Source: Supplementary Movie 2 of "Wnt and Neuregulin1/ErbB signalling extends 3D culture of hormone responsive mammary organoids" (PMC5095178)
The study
The authors embed mouse mammary epithelial cells in growth-factor reduced Matrigel, a gel that supports 3D structures, and test how different growth factor mixtures affect the organoids that form.

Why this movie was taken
It shows an organoid in medium with Neuregulin 1 (100 ng/ml, a ligand for ErbB receptors), R-spondin 1 (20 ng/ml, which potentiates Wnt signalling) and Noggin (100 ng/ml). A companion movie shows medium without R-spondin 1. Filming began after 16 days in culture, with one image per hour for about 96 h (94 frames, played at 15 per second). It is a single greyscale panel, transmitted light on an inverted DIC microscope at 10x, at 37 °C and 5% CO2. No fluorescent marker is used, so cell types are not labelled. There is no printed clock or scale bar. The mouse strain is not stated for this movie.

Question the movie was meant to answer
What happens to the size and shape of an organoid over about four days in this medium, for comparison with medium lacking R-spondin 1?

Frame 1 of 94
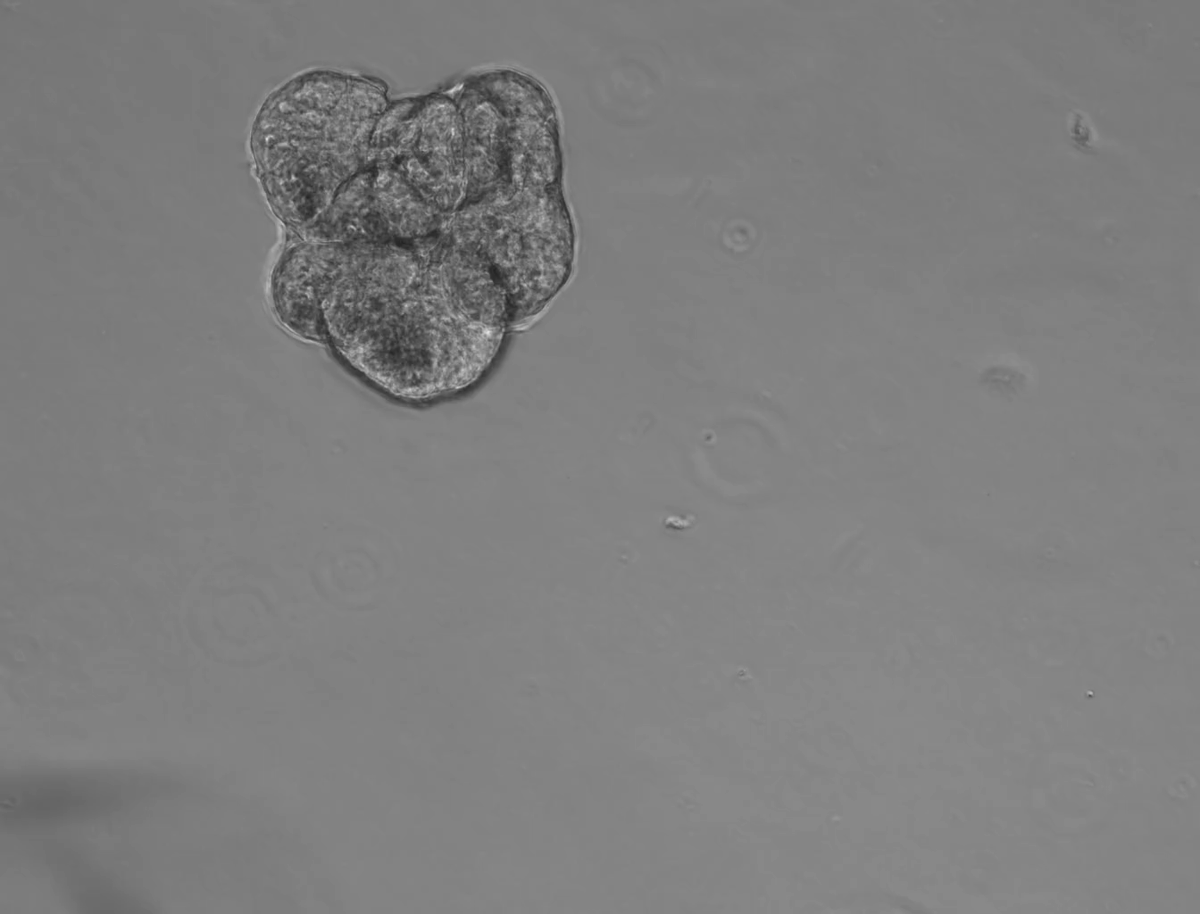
Mammary epithelium is normally a two-layered tube, with luminal cells facing a central cavity and contractile myoepithelial (basal) cells outside, against the basement membrane. Here mouse mammary cells have built a comparable structure in Matrigel, whose laminin and collagen IV give their basal side something to grip. The medium acts on three pathways. Neuregulin 1 binds ErbB3 and ErbB4, which typically pair with ErbB2 to drive growth and survival. R-spondin 1 acts through Lgr receptors to keep Frizzled on the cell surface, so it amplifies Wnt ligands that the cells probably supply themselves. Noggin traps BMPs. The experiment asks whether this mixture sustains growth and shape after day 16, and comparison with the companion movie tests what R-spondin contributes.

At the start the organoid is already a compact, multilobed epithelium: several rounded lobes meet at deep clefts, so earlier growth was probably uneven around its surface, through budding or perhaps fusion of neighbours. The smooth, sharp outer margin, with no cells streaming into the gel, suggests a cohesive epithelium. Darker lobe centres could be thicker tissue, packed cells or shed material in a lumen; transmitted light cannot separate these, nor identify luminal and basal cells. A single frame cannot show whether the organoid is still growing.

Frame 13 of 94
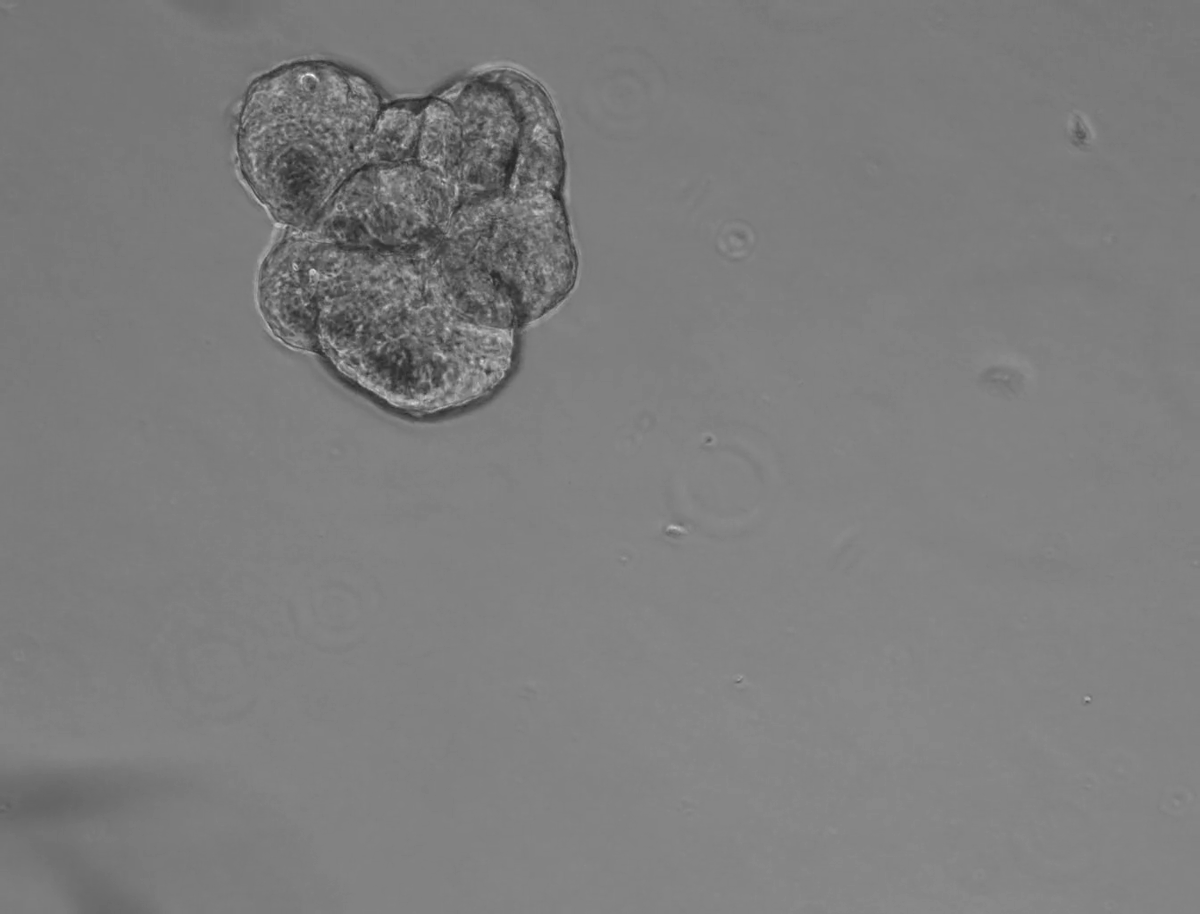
The organoid is still growing after about 10 hours of filming (the first three frames repeat one image), and unevenly: the upper-left lobe and the large lower lobe have pushed outward, while the upper-right flank has hardly moved. Its overall span is about 5% greater in both directions and its outline area about 10% greater, a gradual gain with no sudden collapse, while most particles in the surrounding gel stay nearly in place, so this is not simply drift. Cell division driven by Neuregulin, with Wnt signalling supporting it, is the probable cause, but fluid entering a lumen or lobes flattening could also enlarge the outline, and no division can be resolved here.

The lobes are also reshaping. The upper-left lobe has become rounder and more distinct, its dark centre now a compact patch, and the small lobes between the two upper ones have shifted. Cells probably slide past one another while keeping their junctions, as in other mammary organoids, because the margin remains smooth and no cells enter the gel. The clefts persist, so growth is enlarging existing lobes rather than merging them.

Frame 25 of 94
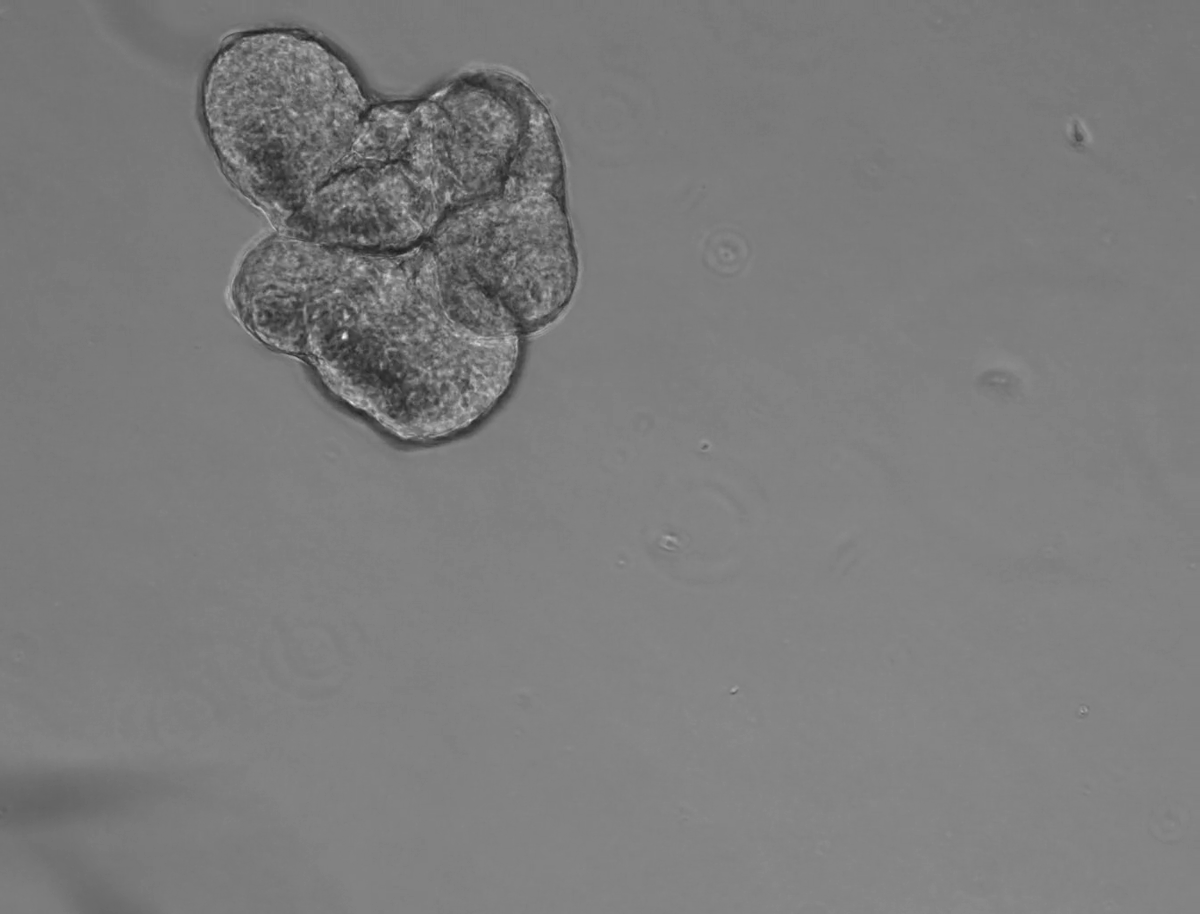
The organoid is growing faster than in the first ten hours and increasingly along outward directions: its span rises about 10% across and 17% lengthwise. The upper-left lobe changes from round to oblong, its blunt tip advancing steadily and much farther than the slight gel drift, while its darker tissue stays near the base. It now resembles an elongating bud. In other mammary organoids, such buds extend by proliferation and cell rearrangement within a cohesive epithelium; the smooth tip here fits that, though luminal fluid could contribute. The lower lobe and its left neighbour also expand, but the right flank barely moves, so cells sharing one medium respond unequally, perhaps through differences in local Wnt supply, cell type or gel resistance.

Inside, the boundary between the upper-left and central lobes shrinks to a partial crease, and their lower contours become continuous. My earlier note that lobes were not merging therefore looks too firm, although folding or overlap in depth could look the same.

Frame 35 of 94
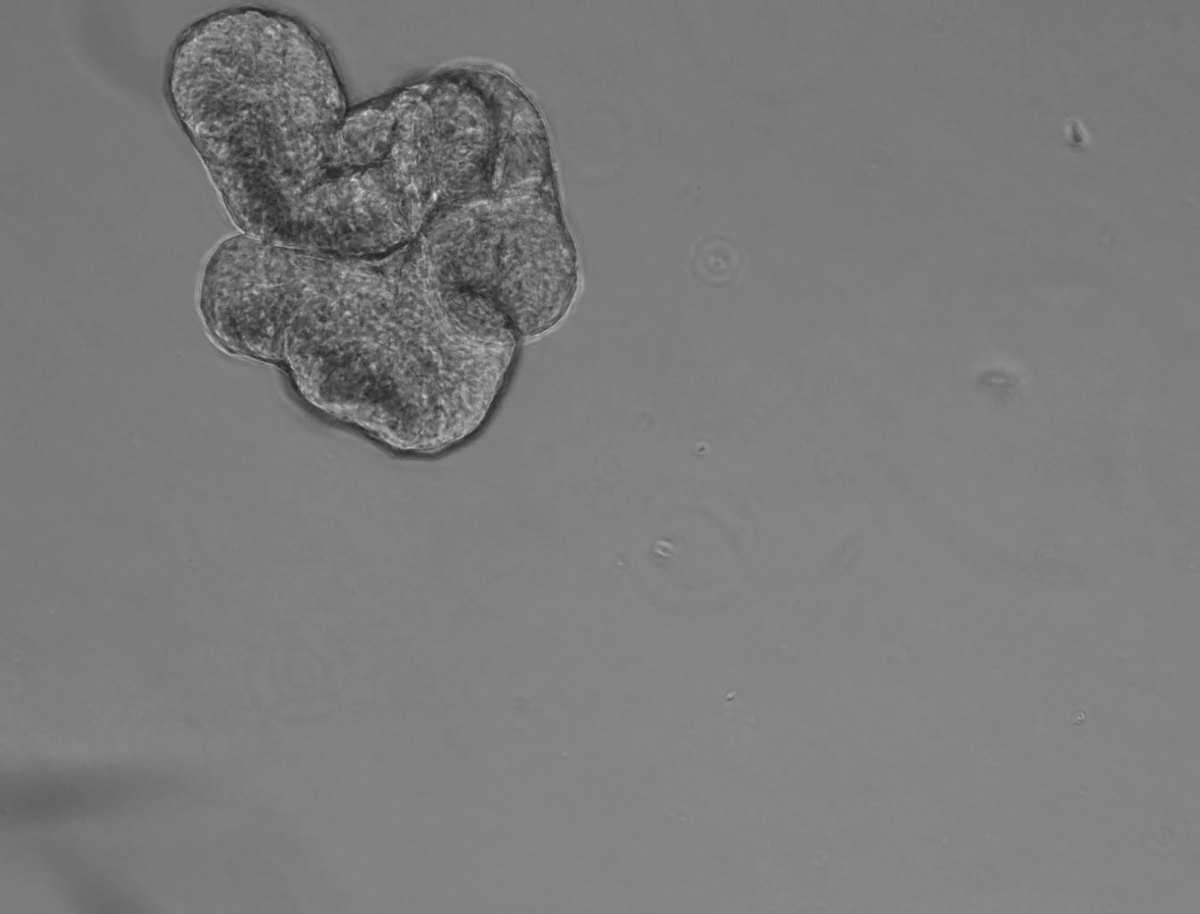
The organoid keeps growing in an outward, polarised way, and much of its tissue is moving toward the branching side: over about 10 hours its span rises roughly 10% across and 7% lengthwise, nearly all on the side bearing the upper-left bud and the small lobe below it. The bud's blunt tip advances steadily and its flanks lengthen, so it looks more like a short, thick branch. Tissue in the central lobes shifts the same way by about two thirds as much, more than twice the nearby gel drift, so tip extension accounts for only part of the advance. The right lobe's outer edge holds nearly still. Proliferation with cell rearrangement through this tissue probably drives the movement; luminal pressure remains possible, although no clear cavity has opened.

The large lower lobe changes from rounded to angular as its outer margin becomes slightly indented, perhaps from uneven local growth or tension, but it is too early to call this a new branch. In its left neighbour, a rounded contour around a dark centre comes and goes. The bud and central lobe still share a continuous contour beneath a persistent crease, which favours one folded epithelium, without settling whether lobes fused. The margin stays cohesive.

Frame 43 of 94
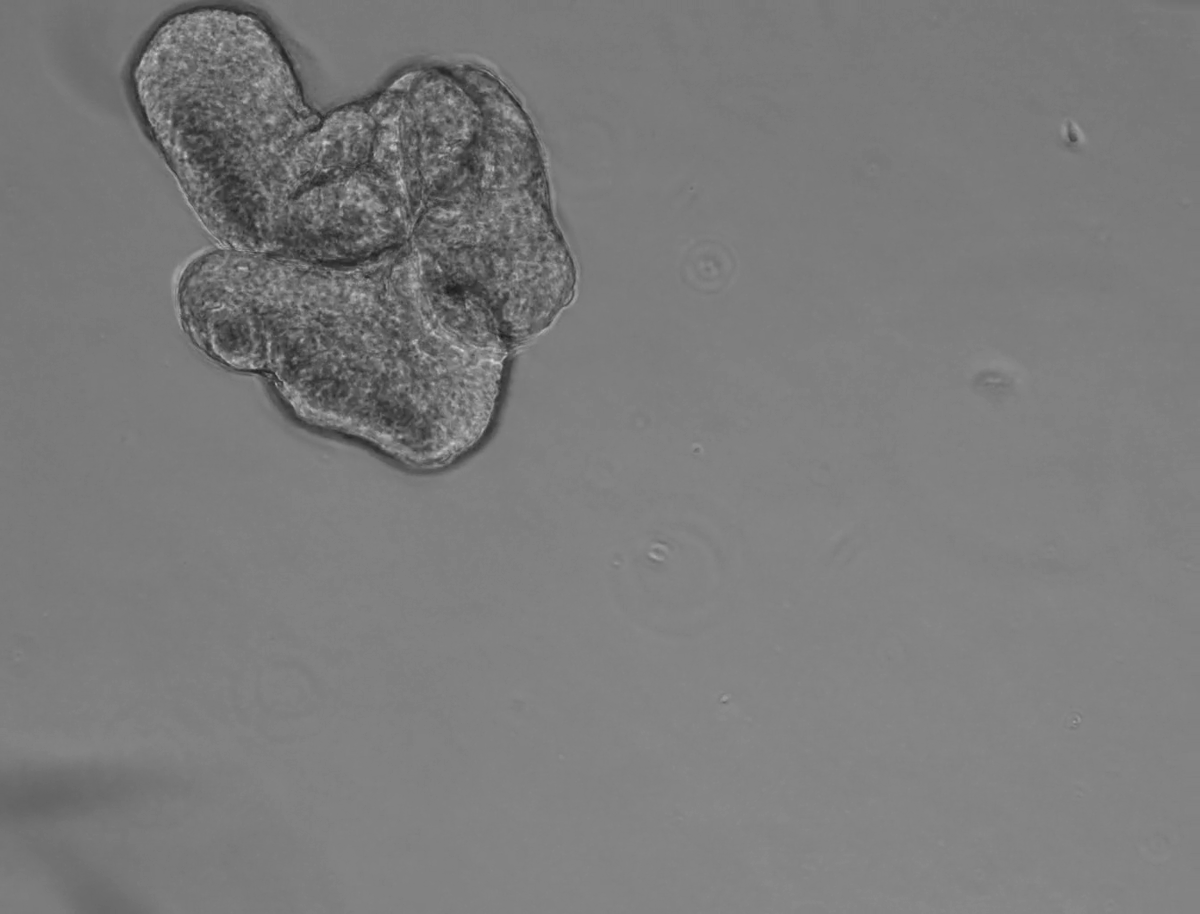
Growth continues on the same side, but it is now moving the branch as well as lengthening it. Over about 8 hours the organoid's span rises some 8% across and only 3% lengthwise. The upper-left bud lengthens slightly at almost constant width, while its tip and base both shift outward, several times farther than the gel drifts. Central tissue follows less far and the right lobe's outer edge hardly moves, so the shift grows toward the tip. Growth spread through this tissue is probably pushing the branch out; the upper right shoulder and the gel beside it also edge that way, so pulling could contribute. Darker, perhaps thicker, tissue now extends farther along the shaft, and the small lobe beside the base elongates toward it.

The lower lobe and its left neighbour also advance. The outer notch between them persists, and a short pale boundary still runs inward from it, although the tissue farther in looks continuous. The rounded contour inside the left lobe sharpens again: a fold, overlapping bud or small cavity are all possible. The right flank shows a slightly more uneven edge and a darker nearby fold, so regional differences in growth persist.

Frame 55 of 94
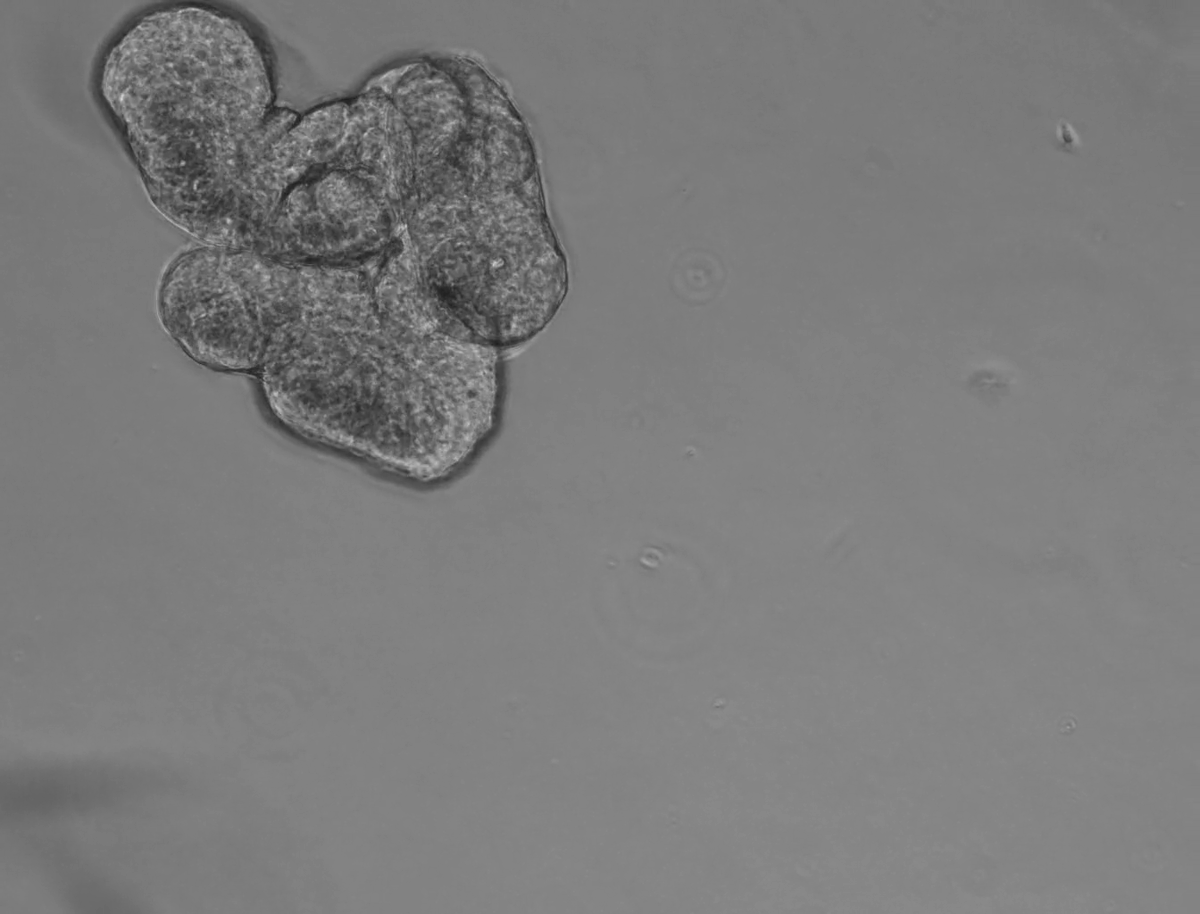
The organoid now widens more slowly while its lobes change shape: over about 12 hours its span rises only some 5% across and 4% lengthwise, although growth in depth would be missed. The upper-left branch hardly lengthens and its tip broadens only about 4%, but the tip shifts outward beyond the gel drift, with central tissue following about half as far. The branch is therefore still being carried outward more than extended.

The lower-left lobe rounds up and the notch beside it sharpens. The contour inside it does not enlarge steadily: it stays mostly a small ring around a dark centre, blurs at times, and spreads to nearly fill the lobe only at the end. A bud, fold or small cavity passing through the focal plane could each do this, so it is no measure of growth. Cells probably proliferate locally while junctional tension rounds the lobe, though luminal fluid could help.

Centrally, the crease opens into an arch around a dome, suggesting folding or overlapping buds. The lower lobe's indentation flattens out, so it was not a new branch. The right lobe rounds and smooths without advancing, remodelling without clear outward growth.

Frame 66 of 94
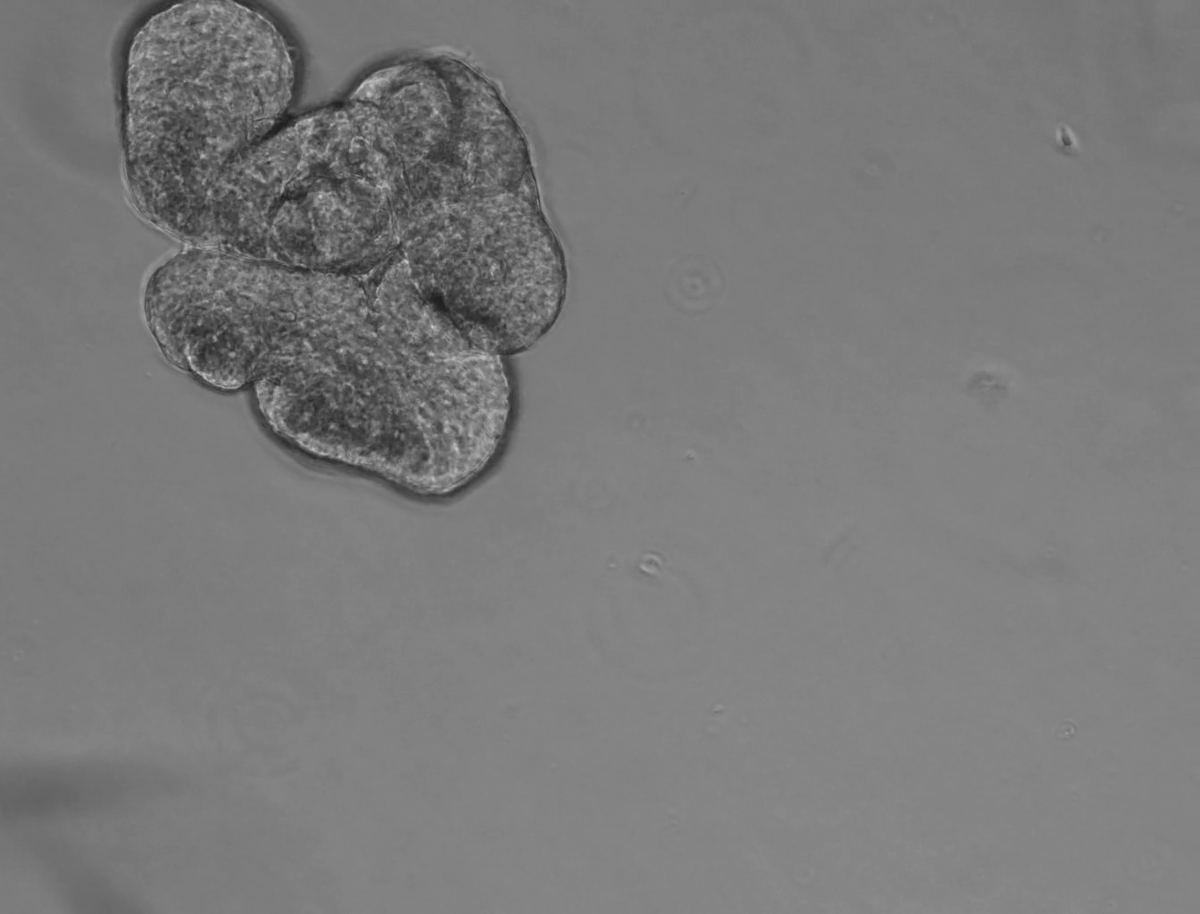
The organoid now bends and folds more than it spreads: its width falls about 5% over these 11 hours because the upper-left branch swings steadily toward the central lobe, not because tissue is lost, since its visible outline area still rises about 7%. Its tip moves inward while the outer side of its base bulges outward, so the branch pivots and the gap beside it narrows to a sharp cleft. Faster growth on the outer flank of the base probably tilts it, though tension or yielding gel could too. The tip reaches the image edge about halfway through, so further lengthening will be missed.

The lower lobe still advances, beyond the slight gel drift, and its tip rounds. In the lower-left lobe, the contour is again a small ring around a dark patch, and late in the interval the tissue over it bulges at the margin as a small knob bounded by a new notch, which could be a small bud or a fold. The central dome's contour keeps shifting, and the right flank's outer edge stays nearly still. The margins remain cohesive.

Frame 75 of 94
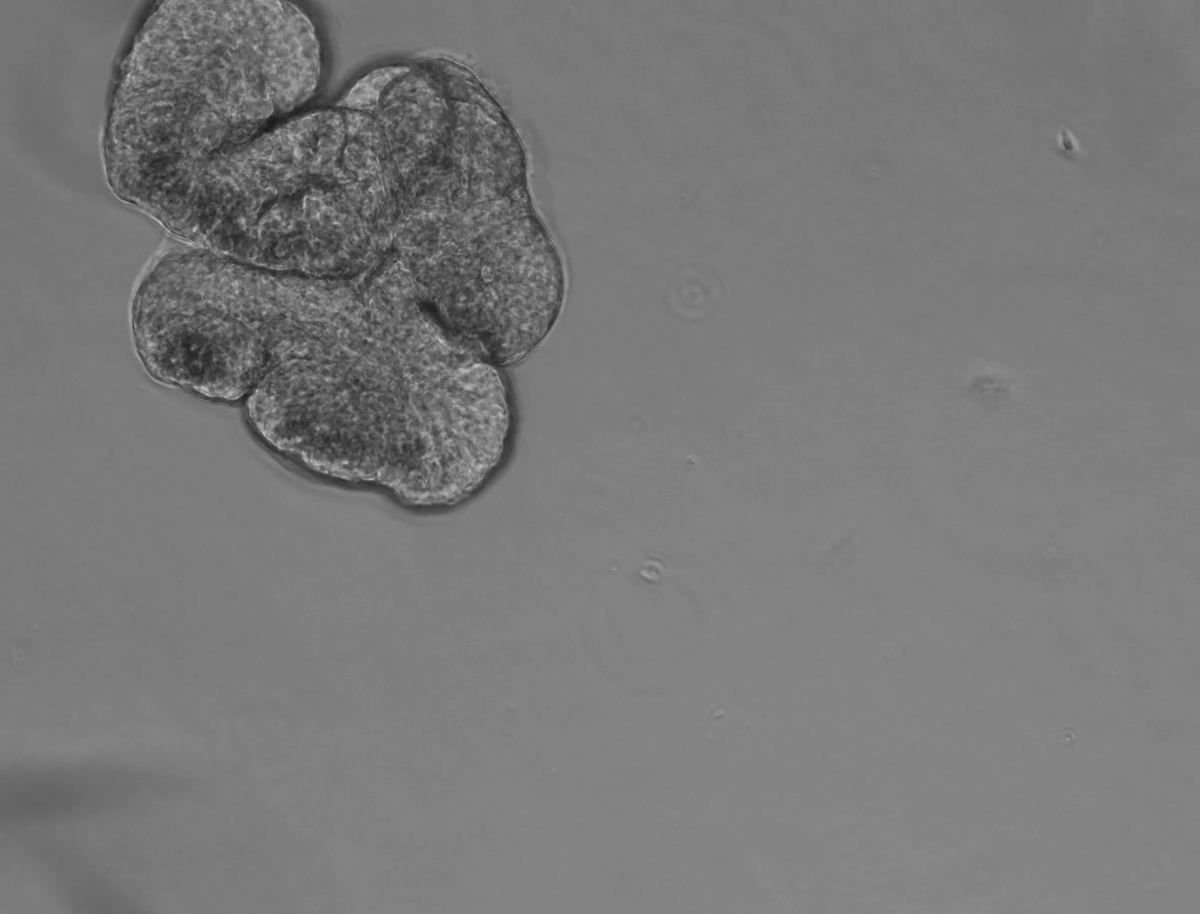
The organoid is still buckling the upper-left branch: over about 9 hours its outer base pushes further into the gel while the tip leans toward the central lobe, deepening the bend. That bulge accounts for nearly all of a roughly 3% gain in width. Continued faster growth on the outer flank would explain both movements, which fits that idea, though a branch simply pivoting would look similar, and the image edge hides the tip, so length cannot be judged.

The lower-left lobe advances outward too. Its small knob flattens into a smooth margin within about three hours, but shallow indentations return close to the same place soon afterwards, over the persisting dark patch. A growing bud would not be expected to vanish and return so quickly, so a shifting fold fits better, with thicker tissue or shed cells possible beneath.

The lower lobe advances little beyond the gel drift, yet its margin becomes scalloped and a shallow notch sets off its tip. Local contraction or uneven growth could cause this; the earlier indentation there flattened, so it need not become a branch. The right flank barely advances, and the epithelium stays cohesive.

